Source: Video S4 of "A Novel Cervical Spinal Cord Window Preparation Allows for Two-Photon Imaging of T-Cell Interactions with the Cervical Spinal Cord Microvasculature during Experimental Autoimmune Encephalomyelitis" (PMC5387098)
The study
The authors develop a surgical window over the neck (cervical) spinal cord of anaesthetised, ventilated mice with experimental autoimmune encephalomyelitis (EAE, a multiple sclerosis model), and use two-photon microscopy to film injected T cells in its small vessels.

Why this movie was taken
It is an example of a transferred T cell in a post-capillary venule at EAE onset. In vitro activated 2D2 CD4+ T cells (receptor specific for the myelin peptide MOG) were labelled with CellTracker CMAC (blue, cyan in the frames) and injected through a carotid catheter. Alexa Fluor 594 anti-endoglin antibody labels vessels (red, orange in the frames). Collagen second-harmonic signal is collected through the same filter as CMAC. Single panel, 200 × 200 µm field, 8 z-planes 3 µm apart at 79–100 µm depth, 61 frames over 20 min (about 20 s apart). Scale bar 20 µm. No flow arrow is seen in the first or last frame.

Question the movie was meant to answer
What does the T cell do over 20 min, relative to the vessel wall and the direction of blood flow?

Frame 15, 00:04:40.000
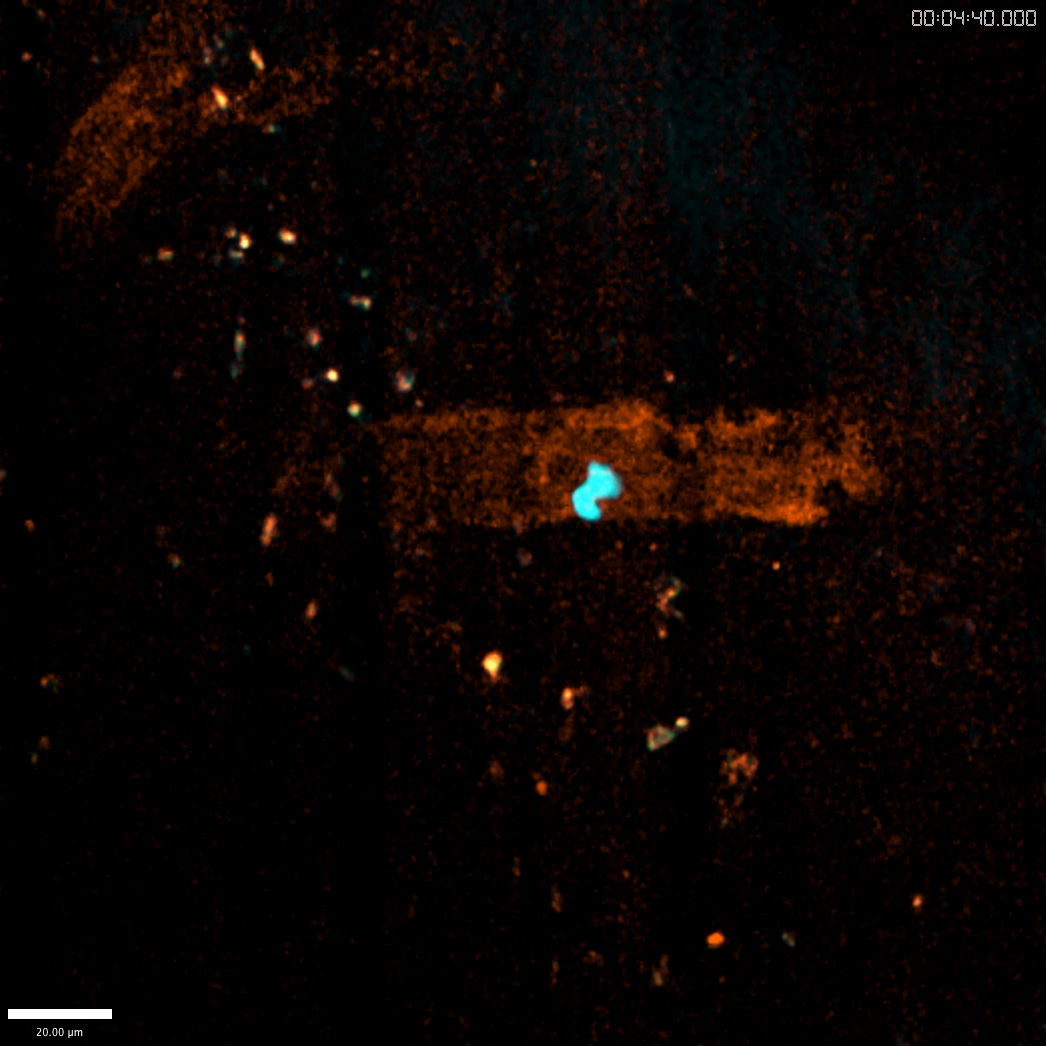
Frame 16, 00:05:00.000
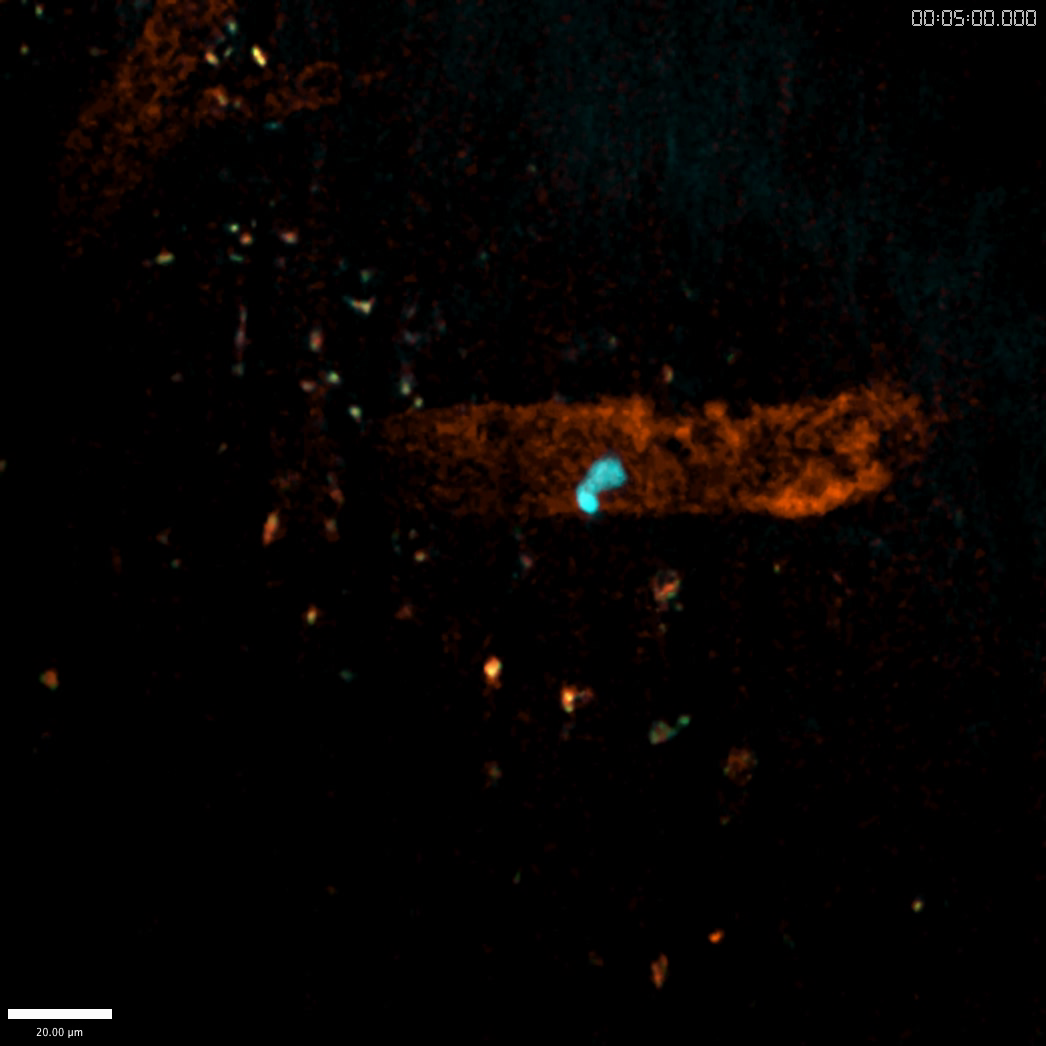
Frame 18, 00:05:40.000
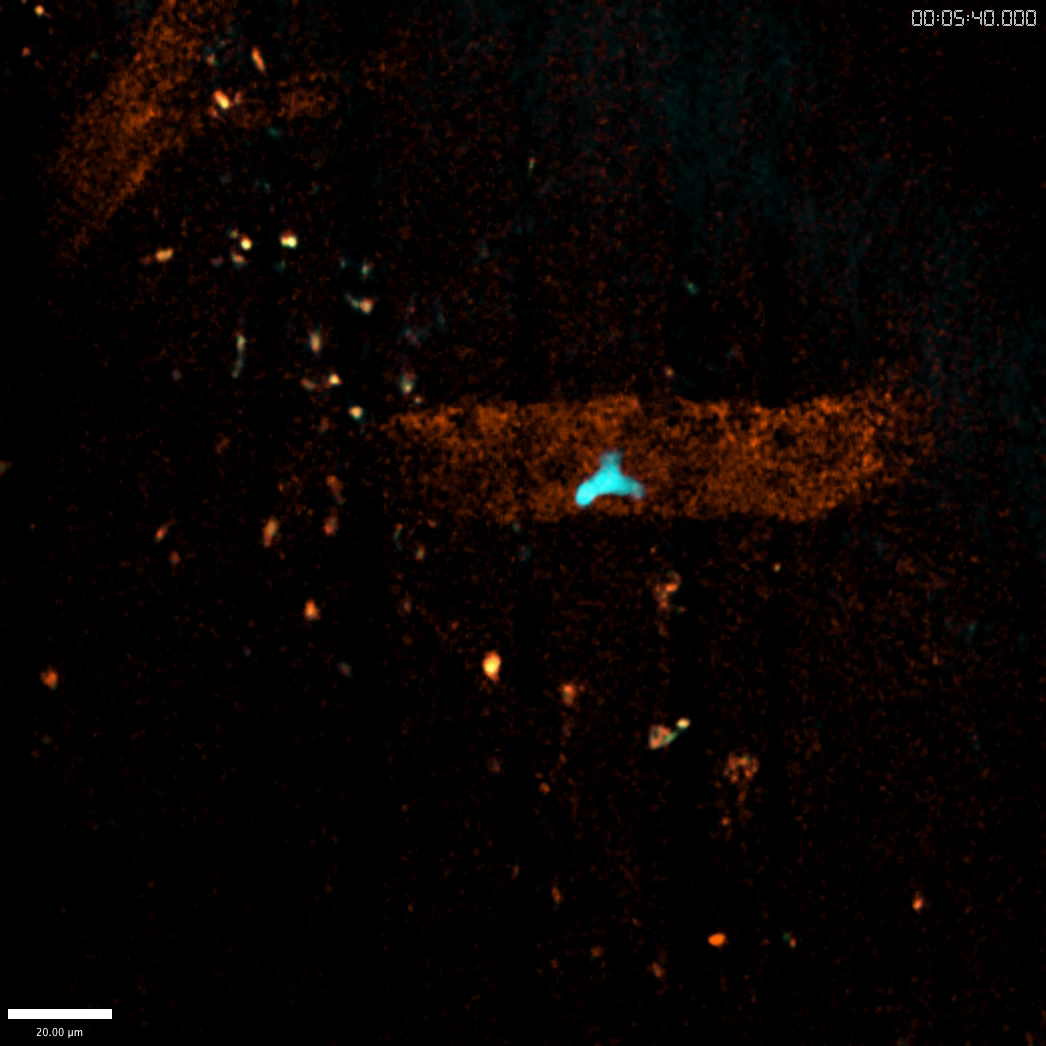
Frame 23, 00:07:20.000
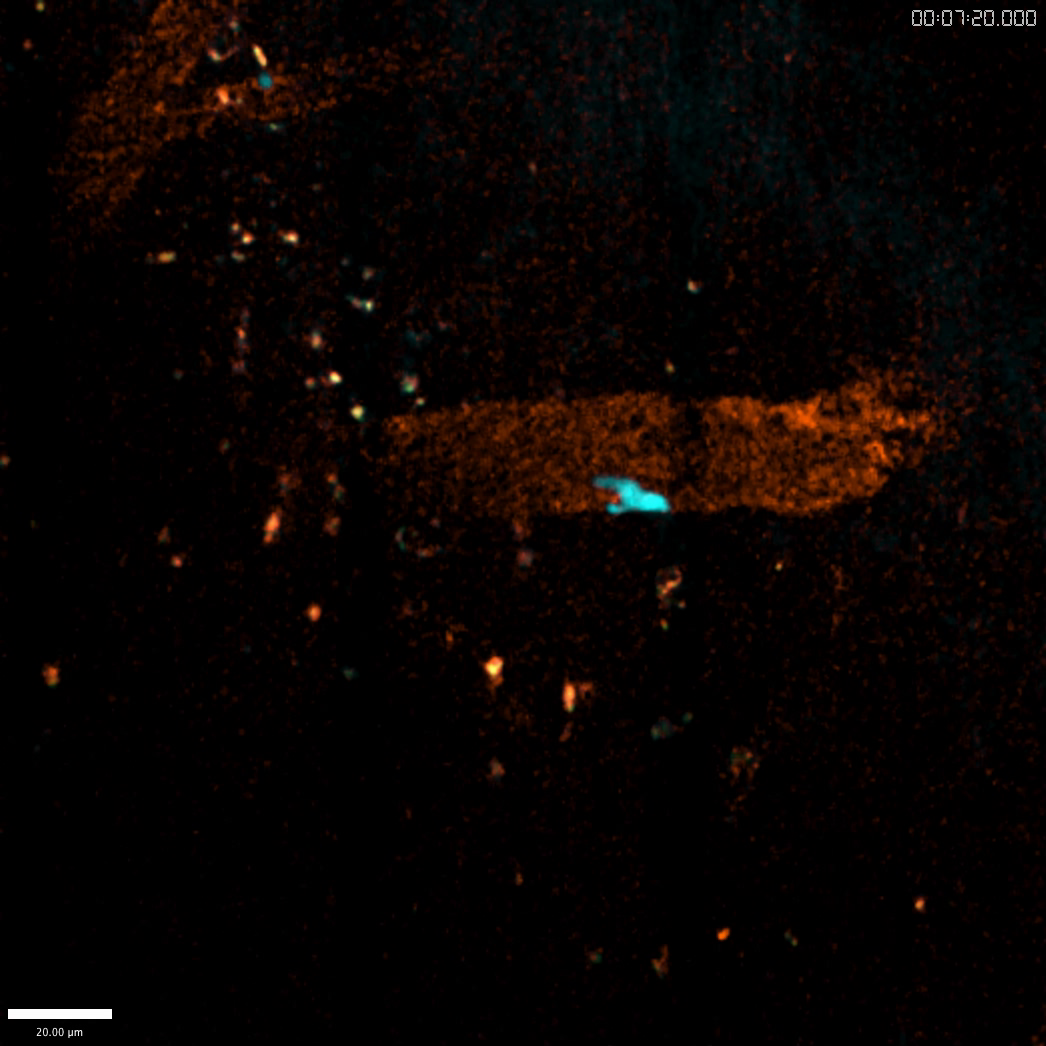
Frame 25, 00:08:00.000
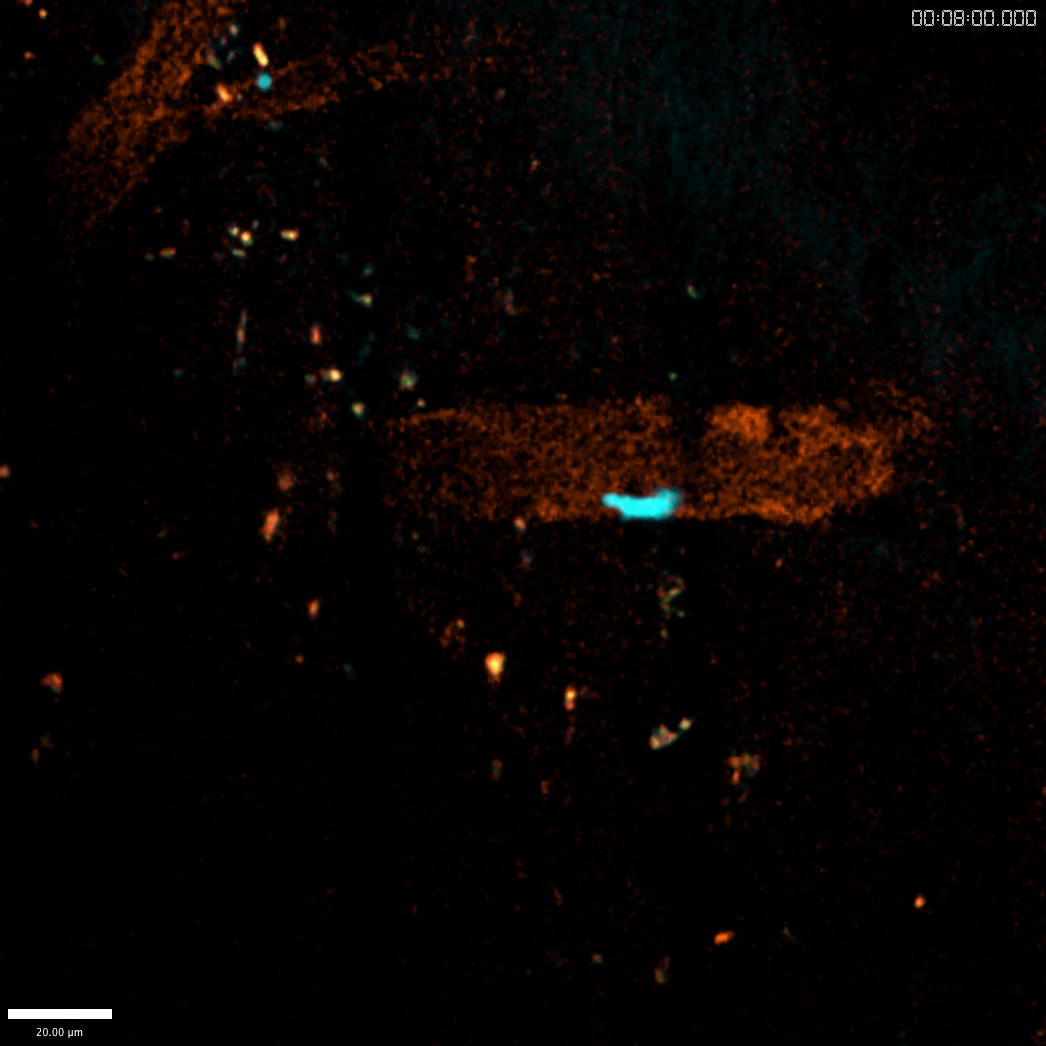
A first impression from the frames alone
The cell's arms open in opposite directions at different times, so flow does not visibly shape it; the cell may be under weak shear or already outside the lumen. Seen: around 03:20-04:20 the fork opens opposite to the first crawl. At 12:00-12:40 the crescent opens the other way, with both arms pointing in the first crawl direction. At 05:40-06:00 three arms point different ways at once. Established: drag on loosely held arms in one steady flow should bend them downstream. Activated T cells can crawl inside the lumen, but effector T cells also patrol the outer surface of CNS vessels after crossing. Inference: the opposite openings, the frequent turns, the slow pace after the first minutes and the short range fit a low-shear or subendothelial/perivascular position at least as well as luminal crawling. The label 'T cell in a post-capillary venule' does not settle this.

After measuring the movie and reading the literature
T cell's arms switch sides; flow untested
One T cell on an inflamed spinal cord venule opens its arms first one way and then the other around its two U-turns; this is real, but arm shape says little about blood flow, and the flat movie leans towards, without proving, a cell still inside the vessel.

The deciding tests cannot be run here: no plasma tracer, no separate z-planes and no blood-exposure label. Shear is untested, and the side of the wall can be tested only in projection.

Seen: one T cell on a 23 um venule opens a fork to the right at frames 11-13, shows three arms at 18-20 and opens a crescent to the left at 37-39. Drift is too slow to cause this. It makes two U-turns, at about 4 and 12 min, within a 25 um range. Its speed, about 4-5 um/min, is below the paper's own crawling range. The arms favour no fixed side, so the reader is right that flow does not visibly shape the cell.

That does not show weak flow. In S3, where dextran fills the vessel and the authors draw flow, both tracked cells also become deeply non-convex, though less often (3 of 56 and 2 of 54 frames against 6 of 61), and by the authors' account one of two reverses. The S5 cell never does (0 of 61). Published CD4 T cells also lose flow bias on endothelium under shear.

In S4 the arms tend to trail earlier motion (r=-0.65 at 2 min), but this repeats clearly in only one of three other tracks. Arms pointed where the cell next went at 2 of 2 turns, yet over all marked frames only 14 of 31 times, so they do not predict direction. My earlier idea of a new front before each turn is therefore only a possibility.

Position: at the side wall the cell's mean position lies inside the endoglin outline in 34 of 34 frames at three thresholds, and its edge sits 0.5 +/- 0.6 um inside. The control is only partly good. It mostly separates a cell the authors mark outside (33 of 36 frames at the middle threshold, 14 of 36 at the lowest), but scores their diapedesis cell inside in 41 of 41, like S4. A coarser test has S4 straddling in 20 of 62 detections. This argues against a cell well outside the vessel, not one just beneath or crossing the endothelium. After frame 40 the cell is over the vessel face and position is open; brighter endoglin beside it late is confounded by dimming and by patches elsewhere.

I favour intraluminal crawling with spontaneous turns (65% early, 55% late). The legend already reports both turns. What remains is arm geometry of one cell: ordinary, low novelty, with a fair caution that the label alone does not settle position.

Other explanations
1. Just beneath or crossing the endothelium, or on the outer face (about 25% early, 35-40% late). For: slow pace, and subendothelial crawling in vitro is slower and flatter (PMC5810271); red beside the cell relative to farther vessel rises from 1.19 to 2.16; the position test misses a known diapedesis cell. Against: 34 of 34 wall frames inside the outline; bright patches also away from the cell, and the left segment dims late, inflating the ratio. A cell well clear of the wall: under 5% early.
2. Weak shear in a cell of either position (about 25%, not exclusive). For: no fixed arm direction in S4, reversals. Against: S3 cells in a vessel with a drawn flow arrow also show arms and one of two reverses; stagnant preparations were excluded. Local flow here is untested.
3. Arms bent by reversing flow (under 5%): no evidence; same-time arm-velocity r -0.26 is inside the null.
4. Drift, projection or display artefact for the shapes (under 3%): shapes exceed drift and change continuously.

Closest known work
Nearest: PMC5387098 (source, opened): same cell, same two reversals. Left as new: only a description of one cell's arm geometry.
PMC6527389 (opened): CD4 T cells on HUVEC at 100 per s go upstream, then migrate randomly; same loss of flow bias under real shear; in vitro, no arm shape.
PMC10651737 (opened): review; rear or front may be attached depending on integrin, so arms need not stream with flow.
PMC10150694 (opened): competing fronts and reversal in neutrophil-like cells in microchannels; same kind of shape event, other cell type.
PMC5116921 (opened): review; crawling preferentially against flow, then scanning the abluminal surface after exit.
PMC5810271 (opened): subendothelial T cell crawling in vitro.

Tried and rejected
Arms as a predictor of direction: failed beyond the two turns (14 of 31 frames). Arms as a flow meter in S3: 33% downstream, 12% upstream of 88 detections from two cells, a possible weak downstream bias but too few cells. Vessel texture as a flow readout: correlation falls 0.54 to 0.16 over 24 frames on the right, cannot separate flow from noise and slow cells. Wall line beyond the cell: not resolved. Top-wall gap at frames 53-54 is -0.8 and -0.2 um, a slight overshoot. Outside-cell control: coarse version S6 26 outside and 38 straddling of 188 detections, S7 0 outside and 7 straddling of 80 although two diapedesis events are reported there; detections repeat cells. One run returned nothing and was redone.

